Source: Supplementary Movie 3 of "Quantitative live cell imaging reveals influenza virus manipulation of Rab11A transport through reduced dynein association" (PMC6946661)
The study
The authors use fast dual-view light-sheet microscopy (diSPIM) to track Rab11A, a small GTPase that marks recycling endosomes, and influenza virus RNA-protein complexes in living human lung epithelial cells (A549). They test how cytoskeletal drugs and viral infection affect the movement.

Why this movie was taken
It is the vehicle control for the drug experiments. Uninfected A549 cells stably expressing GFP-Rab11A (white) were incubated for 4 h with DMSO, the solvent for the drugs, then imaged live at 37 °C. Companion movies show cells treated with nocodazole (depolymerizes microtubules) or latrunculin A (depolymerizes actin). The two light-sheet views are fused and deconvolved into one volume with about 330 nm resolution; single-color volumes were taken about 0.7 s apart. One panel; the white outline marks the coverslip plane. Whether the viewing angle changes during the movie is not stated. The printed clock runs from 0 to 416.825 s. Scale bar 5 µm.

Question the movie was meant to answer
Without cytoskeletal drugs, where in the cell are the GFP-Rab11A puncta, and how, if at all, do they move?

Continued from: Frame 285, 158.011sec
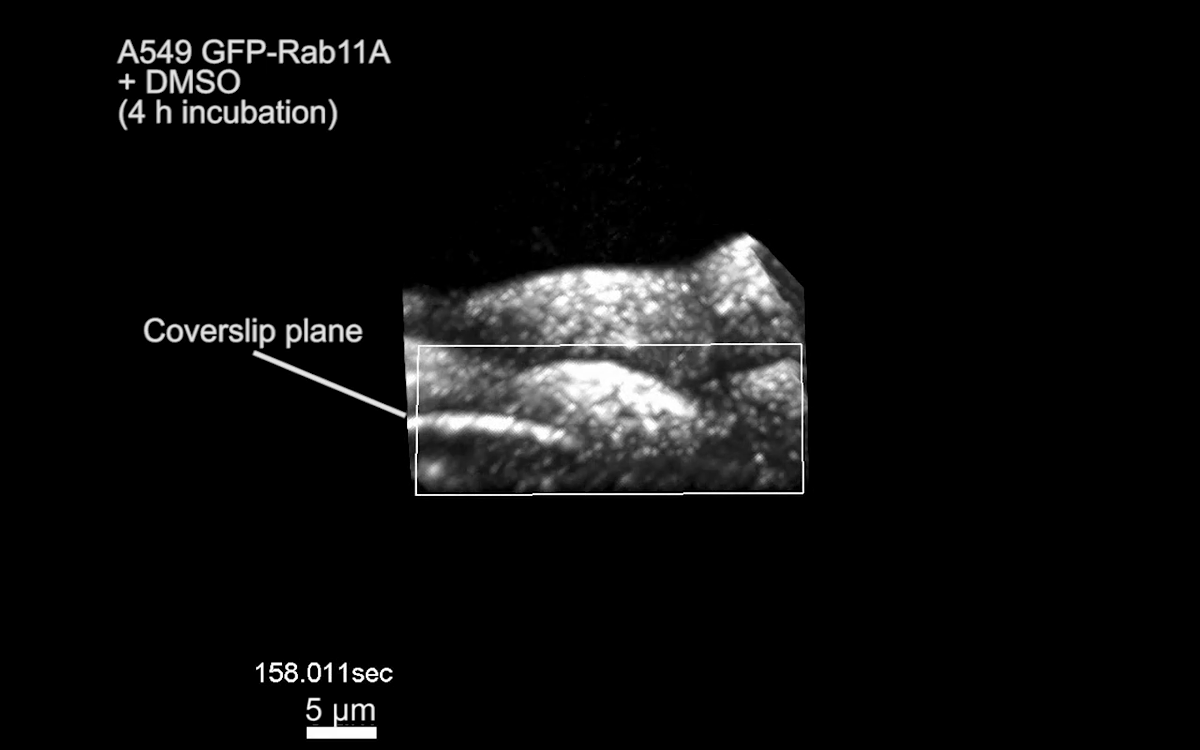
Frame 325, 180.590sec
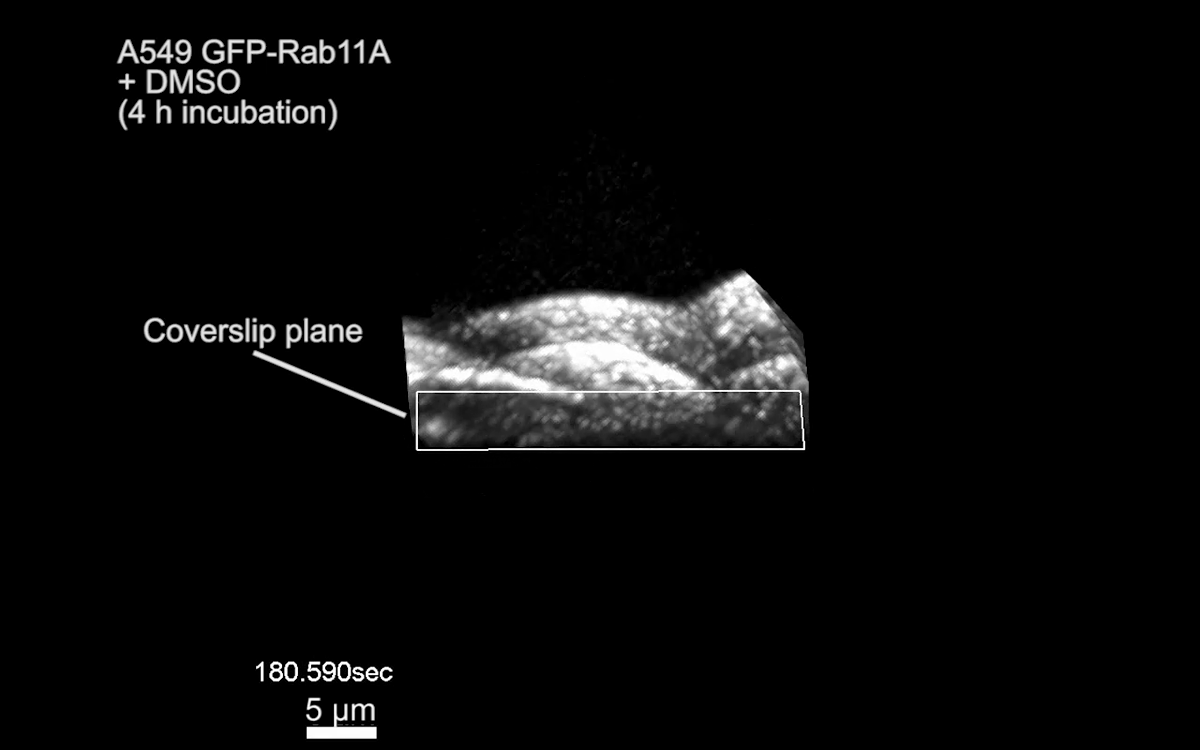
The cells hold Rab11A endosomes through several micrometres of height, and the nearly side-on view now gives a rough minimum. The lower cell's convex limit passes the coverslip's far edge from about 162 s and now projects about 3.5 µm beyond it; the upper cell reaches about 7 µm. If the outline covers the cells' footprint, their highest endosomes lie at least that far above the glass. The lower cell's brightest endosomes still follow its upper limit, with sparser puncta below, though looking along the curved surface also concentrates signal there.

Separate puncta keep changing pattern without net dispersal or collapse, so the steady state probably continues, but heavier overlap makes individual movements less certain. The bright line now rises past the far edge too, so it lies above the glass and better fits a neighbour's upper margin than a feature at the coverslip.

The isolated punctum remains clear at 180 s. Its height in the view barely changes as the outline collapses, as expected for a spot about 2.5 µm above the glass, and it has now held its place for about 80 s since it was first followed. That supports tethering, or debris lodged on the cell above the glass.

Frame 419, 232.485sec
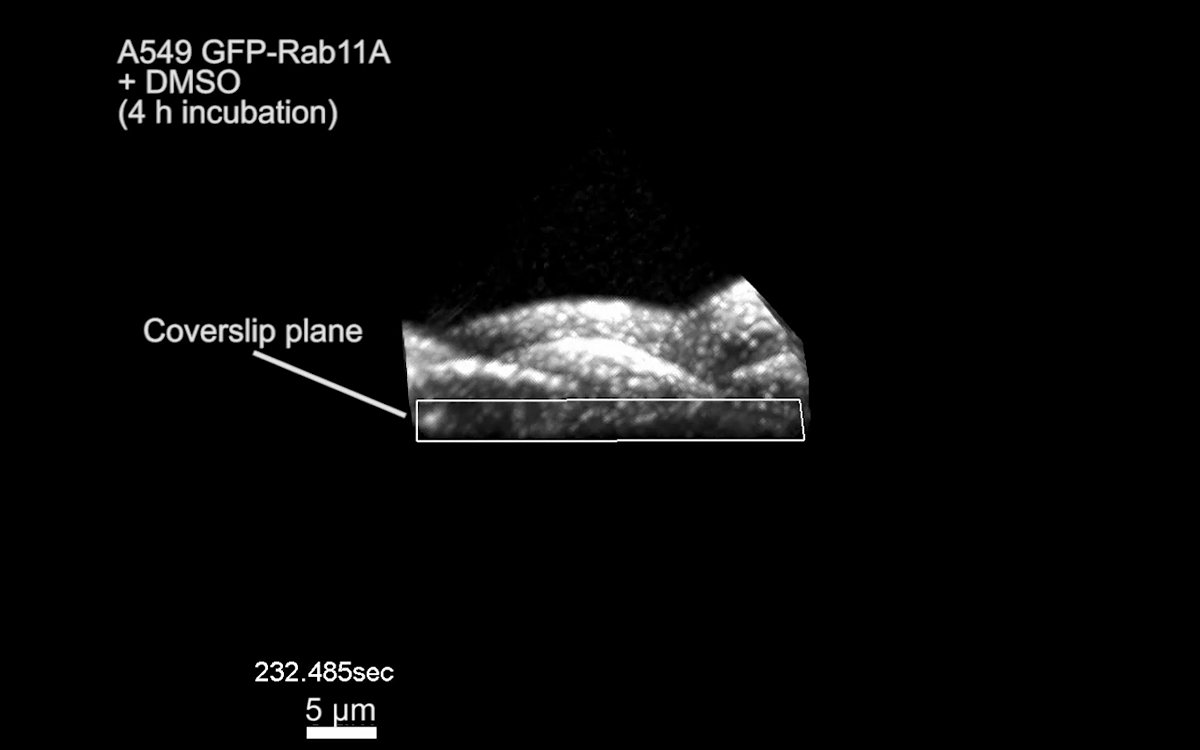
The cells keep their Rab11A endosomes in the same layered layout, and the swinging view now tests this directly. It reaches nearly edge-on at about 207 to 215 s, then tilts back, so 189 and 232 s are seen at similar angles. The domes of both main cells and the neighbour's bright line return with similar shape and brightness, while the small puncta within them differ. This supports a steady state better than earlier comparisons, which mixed movement with rotation, although crowding in the side view hides individual paths.

Edge-on, the lower cell's endosomes reach roughly 6 µm above the glass and the upper cell's about 8 µm, agreeing with the earlier minimums. The brightest signal still lies high, and the zone within about 2 µm of the coverslip is dim with sparse puncta. Because overlap should add signal there too, the pool is probably truly concentrated in the upper cell body, unless the rendering dims deeper layers. The bright line sits about 4 µm up, supporting a neighbour's upper margin.

The isolated punctum can be followed through the edge-on view, about 2.5 µm above the glass, so one Rab11A-positive spot stays put while the crowd around it changes.

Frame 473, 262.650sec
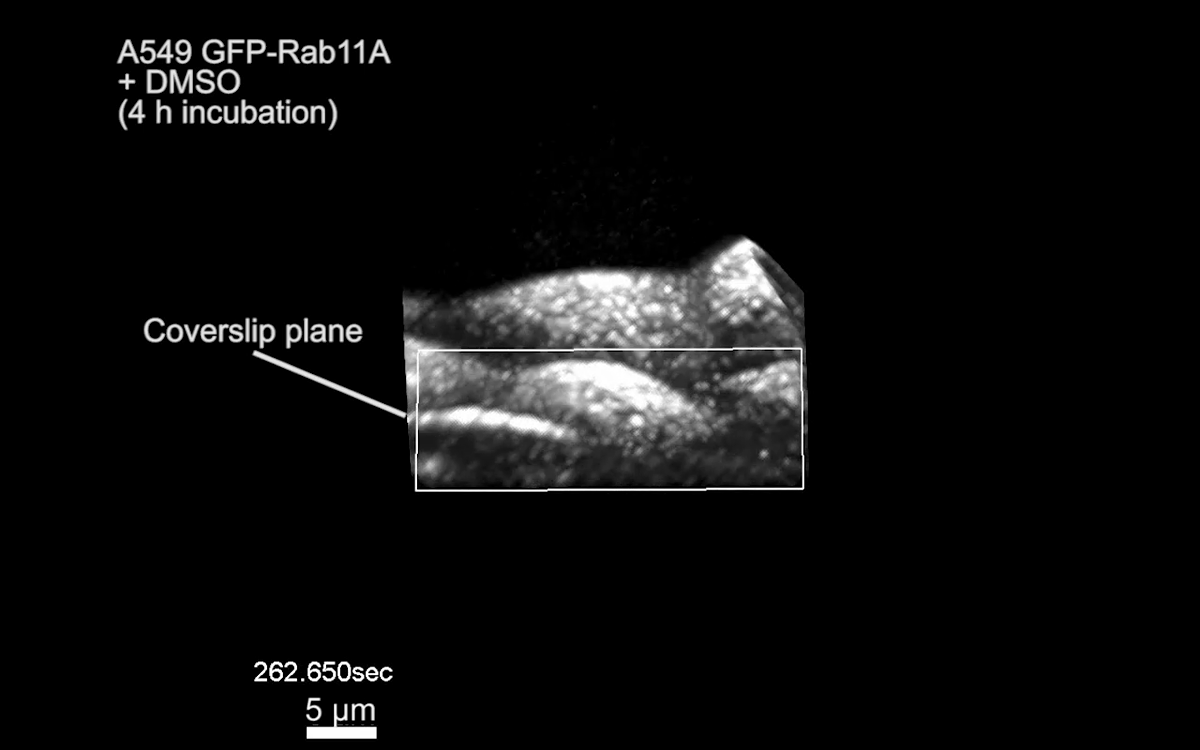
The cells keep their dispersed Rab11A pool, and as the view tilts back from the side, their separate populations come apart again. The lower cell's thin bright arc opens into a broader patch along the dome's top and one flank, while more separate puncta appear below it toward the near margin. The crowded region is therefore probably a sheet or cluster of endosomes in the upper cell body. The edge-on arc partly reflected looking along it, which exaggerates how concentrated the pool is there. A zone of few puncta opens between the two main cells, fitting thin margins where they meet, though no membrane marks the boundary.

Individual puncta in both domes change pattern gradually, with roughly two-thirds of crowded ones still matched within 0.3 µm after 3 s, and without net clustering or dispersal, so the steady state probably continues. On the lower cell's near flank, a bright punctum or small group stays recognisable from about 253 s and grows clearer as the flank opens, so it is probably held there. The isolated punctum beyond the margin also keeps its place. Returning rotation still blurs directions in the crowd.

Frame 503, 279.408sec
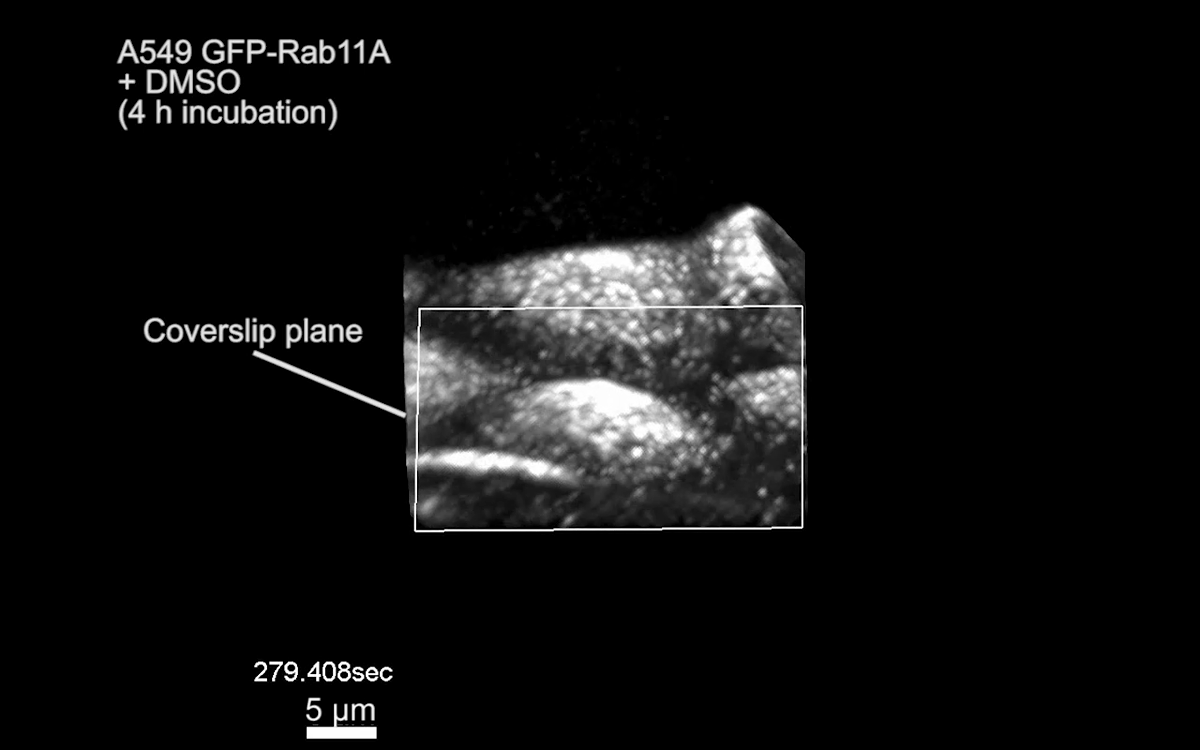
The cells combine a gradually rearranging Rab11A pool with a few endosomes that seem to stay put. The bright punctum on the lower cell's near flank can be followed for the full 17 s. It keeps its place within the flank as the view tilts, so it is probably a paused or tethered endosome or small cluster. Among the crowded puncta around it, about two-thirds still have a match within 0.3 µm after 3 s and the rest have moved on, consistent with short runs or jostling.

The isolated punctum in the neighbouring sparse region also persists. It keeps nearly the same distance from the near edge while the coverslip's projected depth grows by more than half, so it lies about 2.5 µm above the glass. It was visible through the edge-on view at this same height, so it is almost certainly the punctum followed earlier, held for about 3 min.

The zone between the two main cells is now seen to hold many scattered puncta on the upper cell's near side, so endosomes extend sparsely into these margins. Neither cell's pool collapses or disperses.

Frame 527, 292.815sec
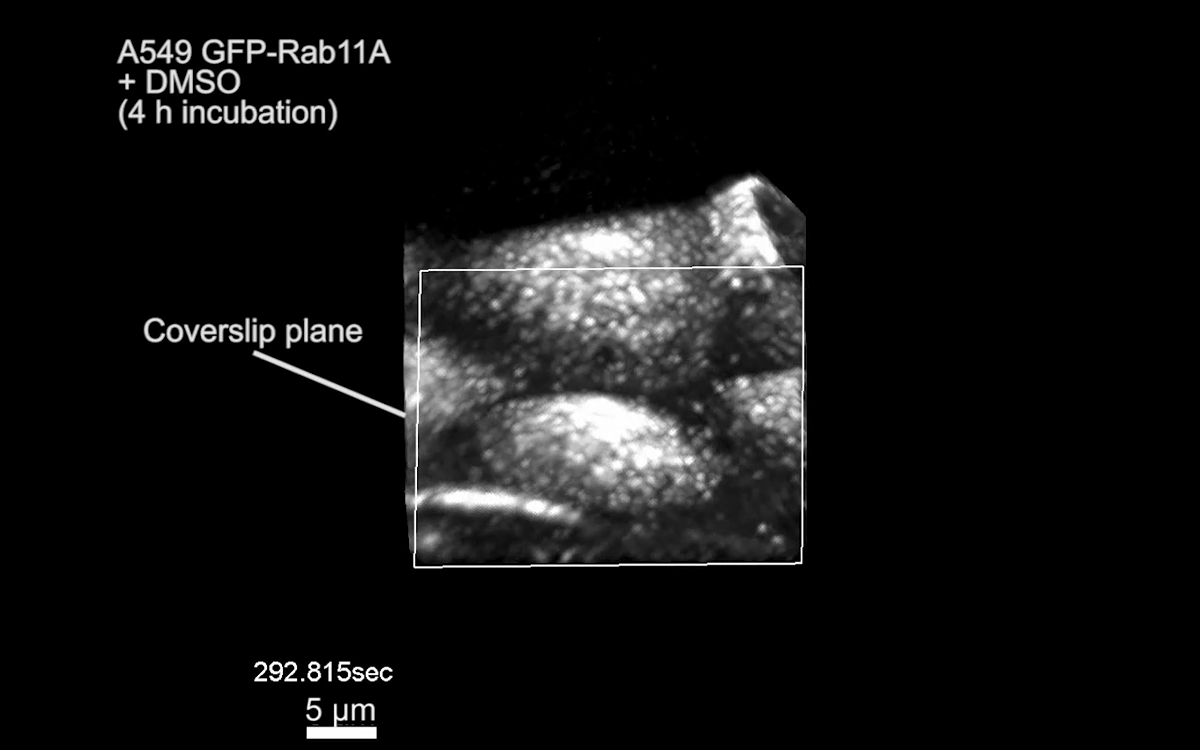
The cells keep clustered and mobile Rab11A endosomes side by side, and the upper cell's cluster regains support as a lasting hub. A compact bright group near the top of its projected population stays recognisable for the full 13 s, while over about 3 s roughly a quarter of the crowded puncta and half of the sparse ones leave their places. The group lies where the earlier cluster should appear if fixed about 7 µm above the glass, so it is probably the same one, and overlap hid it at the steeper angles.

The lower cell's crowded cap opens further across the dome's top and flank, as a sheet of endosomes would when seen more from above, so this is not recruitment. The flank punctum becomes harder to separate from its neighbours from about 289 s, although a bright spot is still near its expected place. It may have stayed there or been replaced, so long-term tethering is unproven.

The isolated punctum still keeps its distance from the near edge as the coverslip's projected depth grows by a third, consistent with a held endosome above the glass.

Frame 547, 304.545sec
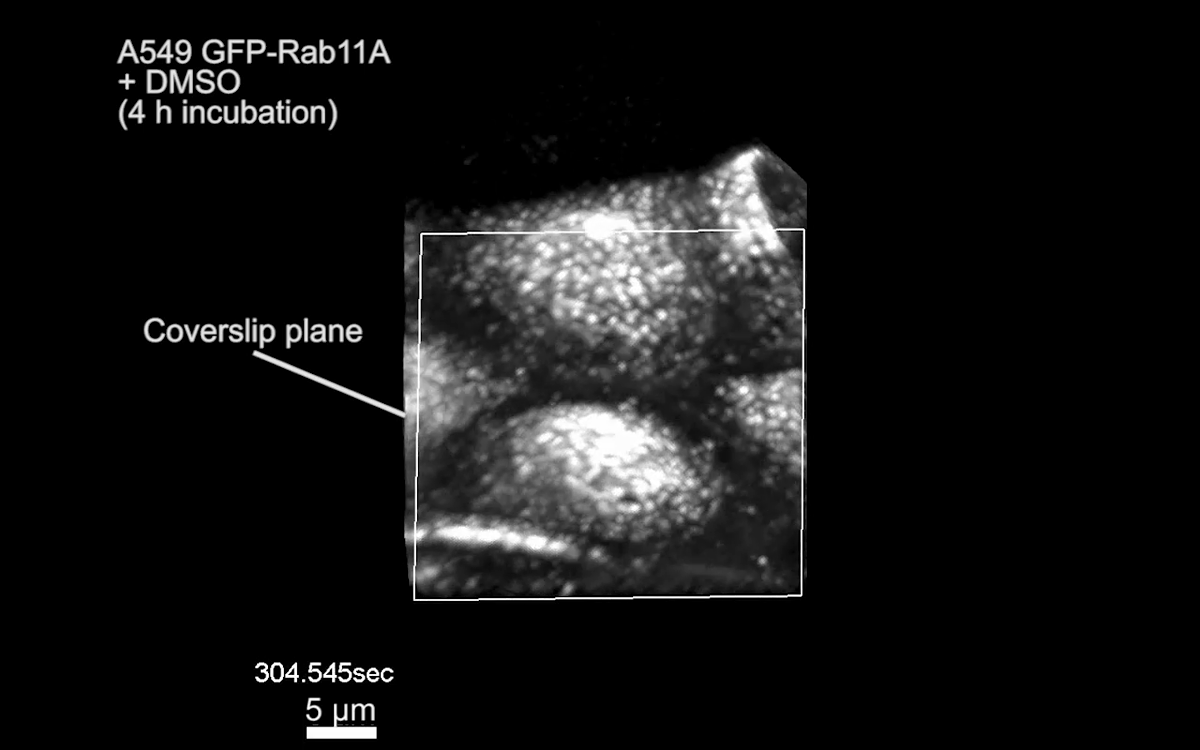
The cells keep their Rab11A hubs while the endosomes around them rearrange, and the upper cell's compact bright group stays recognisable throughout. As the view opens toward the top, the group moves back toward the coverslip's far edge, as a structure fixed about 7 µm high in the cell would. This strengthens the case for a lasting compartment, though the centrosome remains unmarked.

The lower cell's cap becomes a rounded, crowded patch, and separate puncta show beyond its far limit at about 301–304 s. They were probably hidden behind the dome, so sparse peripheral endosomes seem to surround the hub. Over about 3 s, roughly three-quarters of crowded puncta but little more than half of the sparse ones keep a match within 0.3 µm, so the peripheral endosomes are probably the more mobile. Many look elongated from about 298 s, but this occurs in both cells together, so viewing angle may explain it better than new tubules.

The isolated punctum still holds its position, consistent with tethering.

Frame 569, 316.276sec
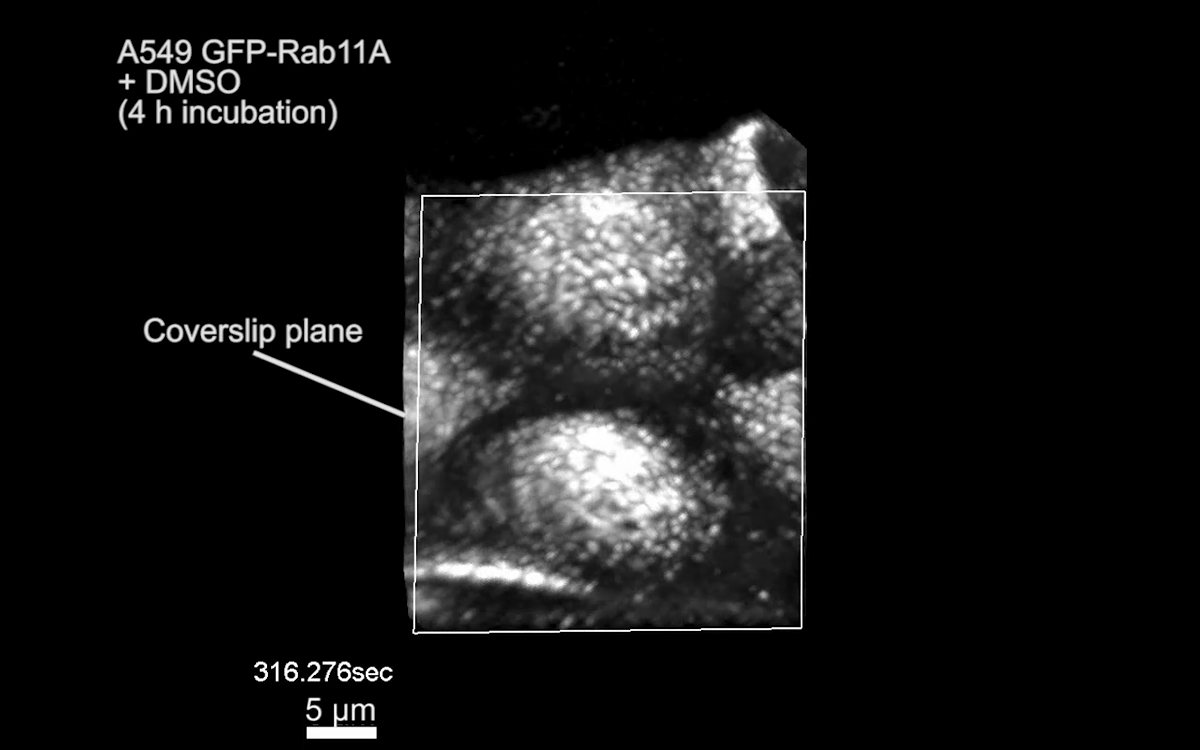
The cells keep their Rab11A hubs fixed while the surrounding endosomes rearrange, and the more top-down view begins to show what a hub contains. The upper cell's bright group crosses back inside the coverslip's far edge, as a structure held high in the cell would. By 316 s it looks less solid and breaks into separate puncta, so it is probably a crowd of endosomes, and its earlier compactness partly reflected overlap. I see no general outflow that would suggest dispersal.

The lower cell's core stays in place, with a clearer boundary against a dimmer flank from about 314 s, probably where the dense endosome layer ends. An elongated structure about 3 µm long stands out on its near flank around 306 s and blends in within seconds; it could be a tubule or a row of endosomes.

Over about 3 s, roughly a quarter of crowded puncta and a third of sparse ones leave their places while the rest keep a match within 0.3 µm, so pauses are common. The isolated punctum still holds its position, consistent with tethering.

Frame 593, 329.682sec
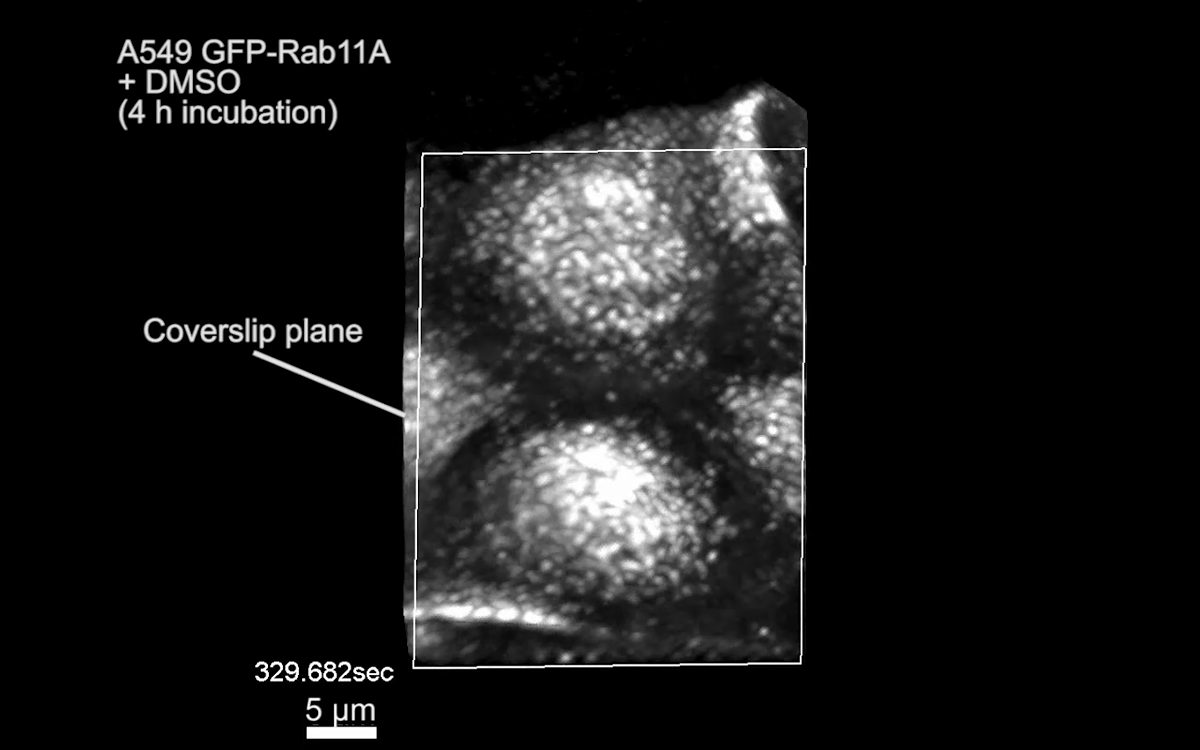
The cells keep their pools of Rab11A endosomes in place, and the more top-down view shows that the two cells arrange them differently. The upper cell spreads separate endosomes over a rounded area about 12 µm across, with only a small bright group near its far limit, whereas the lower cell keeps a single dense core. The upper group is therefore a modest local crowd within a broad population, but a durable one, since it has kept the same place, high in the cell, for more than 4 min. The cells may differ in how tightly they gather recycling membranes, or the lower cell's core may simply have more endosomes stacked along the line of sight.

Around both, endosomes turn over gradually. After about 3 s, roughly three-quarters of crowded puncta and 60% of sparse ones keep a match within 0.3 µm, and there is no net outflow or collapse, as expected if traffic is balanced. The isolated punctum has held its position through more than 4 min, still consistent with tethering, so mobile and held endosomes probably coexist. Motors remain unresolved.

